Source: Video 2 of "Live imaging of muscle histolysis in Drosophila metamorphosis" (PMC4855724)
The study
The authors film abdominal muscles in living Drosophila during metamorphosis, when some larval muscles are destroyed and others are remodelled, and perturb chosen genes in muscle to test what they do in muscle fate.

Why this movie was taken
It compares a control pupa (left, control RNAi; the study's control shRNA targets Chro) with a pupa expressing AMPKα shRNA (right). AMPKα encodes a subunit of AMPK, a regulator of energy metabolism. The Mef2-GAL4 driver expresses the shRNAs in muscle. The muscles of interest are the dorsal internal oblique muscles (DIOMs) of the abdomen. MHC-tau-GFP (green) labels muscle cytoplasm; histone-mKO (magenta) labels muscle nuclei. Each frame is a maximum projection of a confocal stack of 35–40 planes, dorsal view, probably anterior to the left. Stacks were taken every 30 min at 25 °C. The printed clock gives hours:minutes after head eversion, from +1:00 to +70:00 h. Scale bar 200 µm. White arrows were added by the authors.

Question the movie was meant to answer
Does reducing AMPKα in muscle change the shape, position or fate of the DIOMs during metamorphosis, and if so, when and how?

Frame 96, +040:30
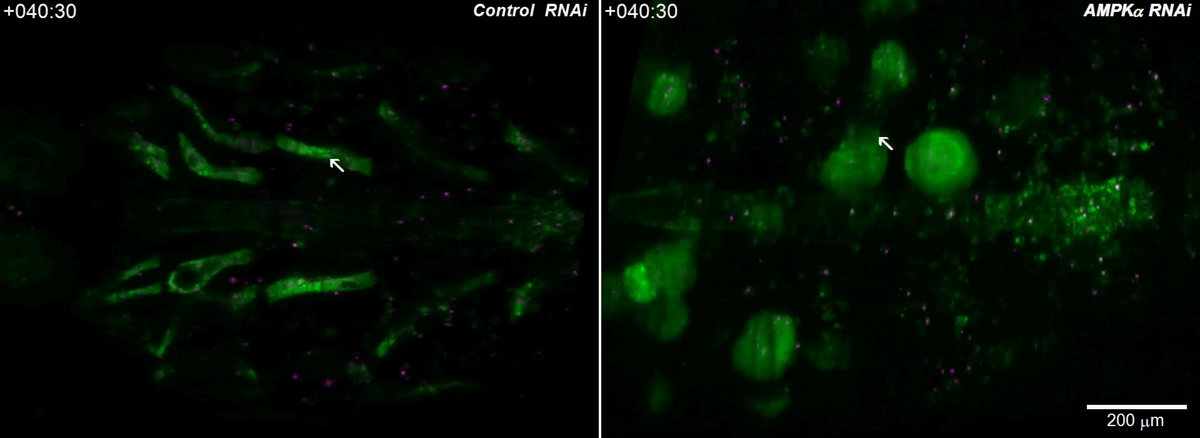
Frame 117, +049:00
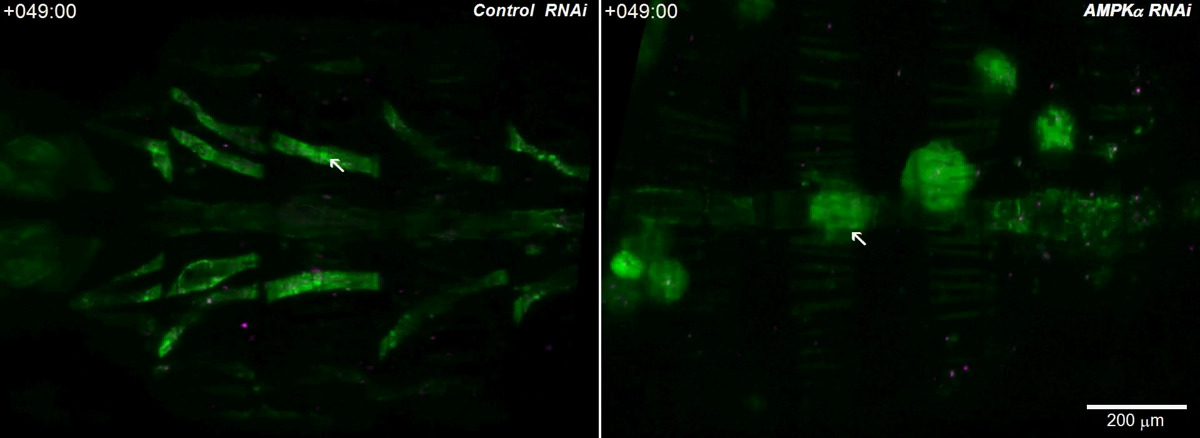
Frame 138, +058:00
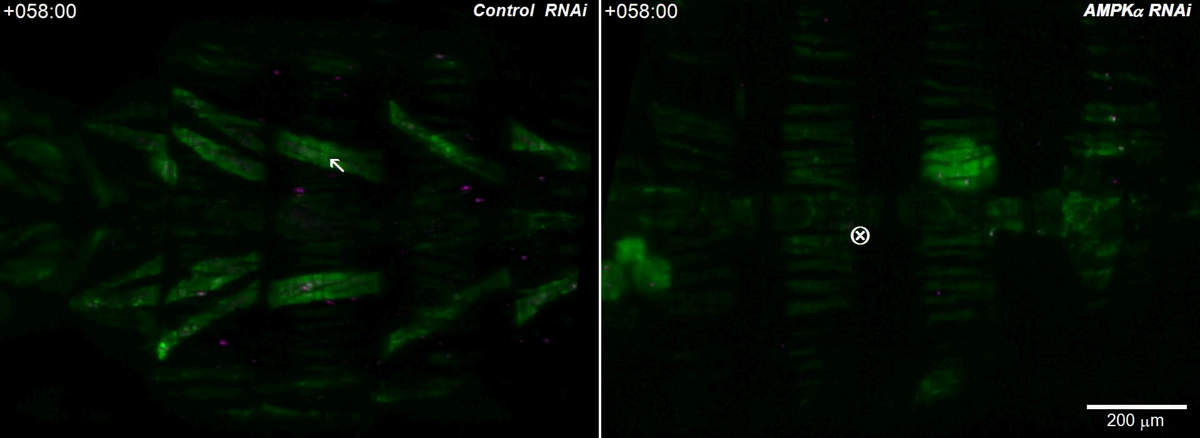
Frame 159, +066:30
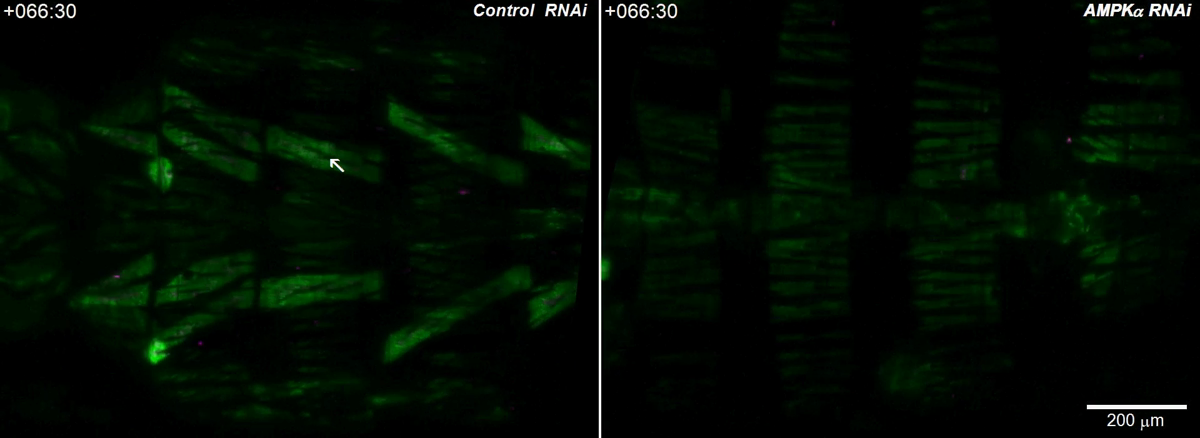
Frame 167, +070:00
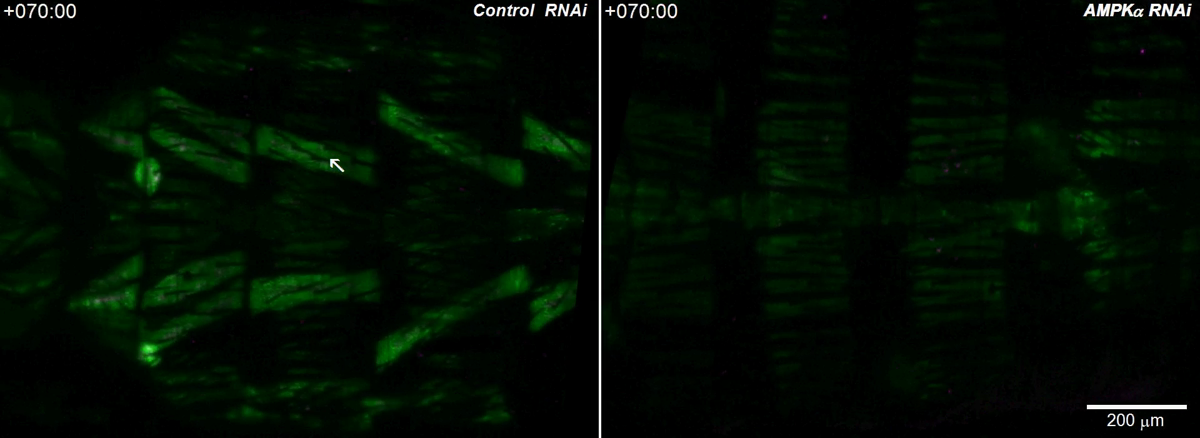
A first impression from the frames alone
Detached DIOM spheres stay whole for many hours, then lose all cytoplasmic label within one 30-min interval and leave nuclei behind. Seen: three bright spheres are present in one time point and absent in the next (about +55:30 to +56:00, +56:30 to +57:00, +66:00 to +66:30), with no MHC-tau-GFP globules left. Two leave a histone-mKO cluster at the site. Doomed larval muscles in the same pupa instead crumble over about two hours into globules that persist for many more. Inference: this is a different form of death, perhaps membrane rupture with release of soluble cytoplasm, and not late histolysis. Sinking out of the stack would take the nuclei along too, although the nuclei were not traced individually.

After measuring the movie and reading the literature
Floating muscle spheres vanish suddenly, leaving nuclei behind
In one fly pupa with reduced muscle AMPK, three detached, rounded muscles each lost their green label within half an hour, and clumped nuclei clearly stayed behind at two of the three sites; the source paper already reports, counts and illustrates this.

What could not be tested comes first. Nothing here images a membrane, raw stacks are unavailable, and one picture every 30 min cannot resolve the event. The one available test of rupture, a haze of released GFP, was negative at 3 of 3 sites, though display scaling and dilution could hide it.

When AMPKα is silenced in muscle, the dorsal internal oblique muscles detach and round into floating spheres. The first reader saw three vanish between consecutive time points.

That is real in 3 of 3 spheres in this one pupa. Green signal at each site falls from 58 to 8, 79 to 23 and 77 to 22 within one step, each sphere is tracked until the frame before, and adult fibres barely change. No clock gap coincides. Two spheres dimmed somewhat beforehand. The last sphere was probably the same one for about 31 h, through contacts with neighbours, and nearly still for its final 7 h.

Nuclei clearly remain at 2 of 3 sites: at the last in all 8 later time points, at the lateral one for about 1 h above random sites. The arrowed site is weak and intermittent, so drifting out of the stack is not excluded there. My first draft claimed all three; the reader's 'two' was right. No new globules appear at any site. Doomed muscles do crumble into globules, but over differing periods from +1 to +10 h, not a uniform two hours.

The interpretation is partly supported. These losses look like a death unlike sarcolyte histolysis. Whether the label leaks through a torn membrane or is degraded is untested; the missing haze and prior dimming give some weight to degradation.

The source paper already reports this: 13 spheroids lost tau-GFP within 30-min intervals, condensed nuclei persisted 1-3 h, and no sarcolytes formed. Figure 7d prints the lateral sphere of this movie; Figures 1i, 3 and 10 show spheroids and their separate fate. Figures 2, 4 and 6 supply the contrasts. Videos 1 and 3 hold no AMPKα pupa, so I could not replicate it; sampled control panels show no spheres. Literature searches found no independent account.

The remaining new element is the word 'rupture' for three spheres, without a test. Interest is low.

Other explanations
(1) Fast proteolysis inside the sphere; the paper offers 'proteolysis or leakage' for Cp1 RNAi. For: condensed nuclei outlast GFP there too, no haze here, some prior dimming. Against: Cp1 loss is described as gradual with shrinkage, but its rate was not measured here. About 30 %. (2) Sphere moved out of the stack. For: spheres move and leave view; raw stacks are unavailable; arrowed-site nuclei are weak. Against: clear nuclei at 2 of 3 sites; the last sphere was nearly still for about 7 h. Under 5 % for the last, about 7 % lateral, about 20 % for the arrowed. (3) Frame, gain or clock artefact: fibres remain, no gap, under 1 %; background does dip slightly at the second and third losses. (4) Engulfment by haemocytes: no label; clearing a body about 100 µm wide in 30 min without fragments is unlikely, about 5 %.

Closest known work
PMC4855724 (source, opened): same event, same sphere, same lack of sarcolytes; it counts 13 and gives the 30-min loss. Left as new: only the word rupture, untested. PMC4785973 (opened by keyword): same group's remodelling model; no match for AMPK or spheroid. PMC5249261 (opened by keyword): RNAi screen of remodelling abdominal muscles; no match for AMPK or for spheroid muscles. PMC4095857 (not opened, abstract): perdido RNAi detaches adult abdominal muscles; the abstract opening does not mention abrupt label loss.

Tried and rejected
Frame gaps and repeats at the losses: none. Gain change: fibres stable. Released-GFP haze round each of the 3 spheres: none, no positive control. First nuclear ROI at the arrowed site was contaminated by the authors' crossed-circle mark, redone. My earlier draft said nuclei were left at all three sites and that the reader undercounted; the weak third site does not support that, so it is withdrawn. Whole-panel granule counts decline slowly over the movie. Earlier sphere disappearances (+38 to +45 h) looked at but not classified. Cp1 panel of Video 1 viewed at about 2-h steps, not quantified, so abrupt versus gradual rests on the paper's text. Literature queries gave no independent report.

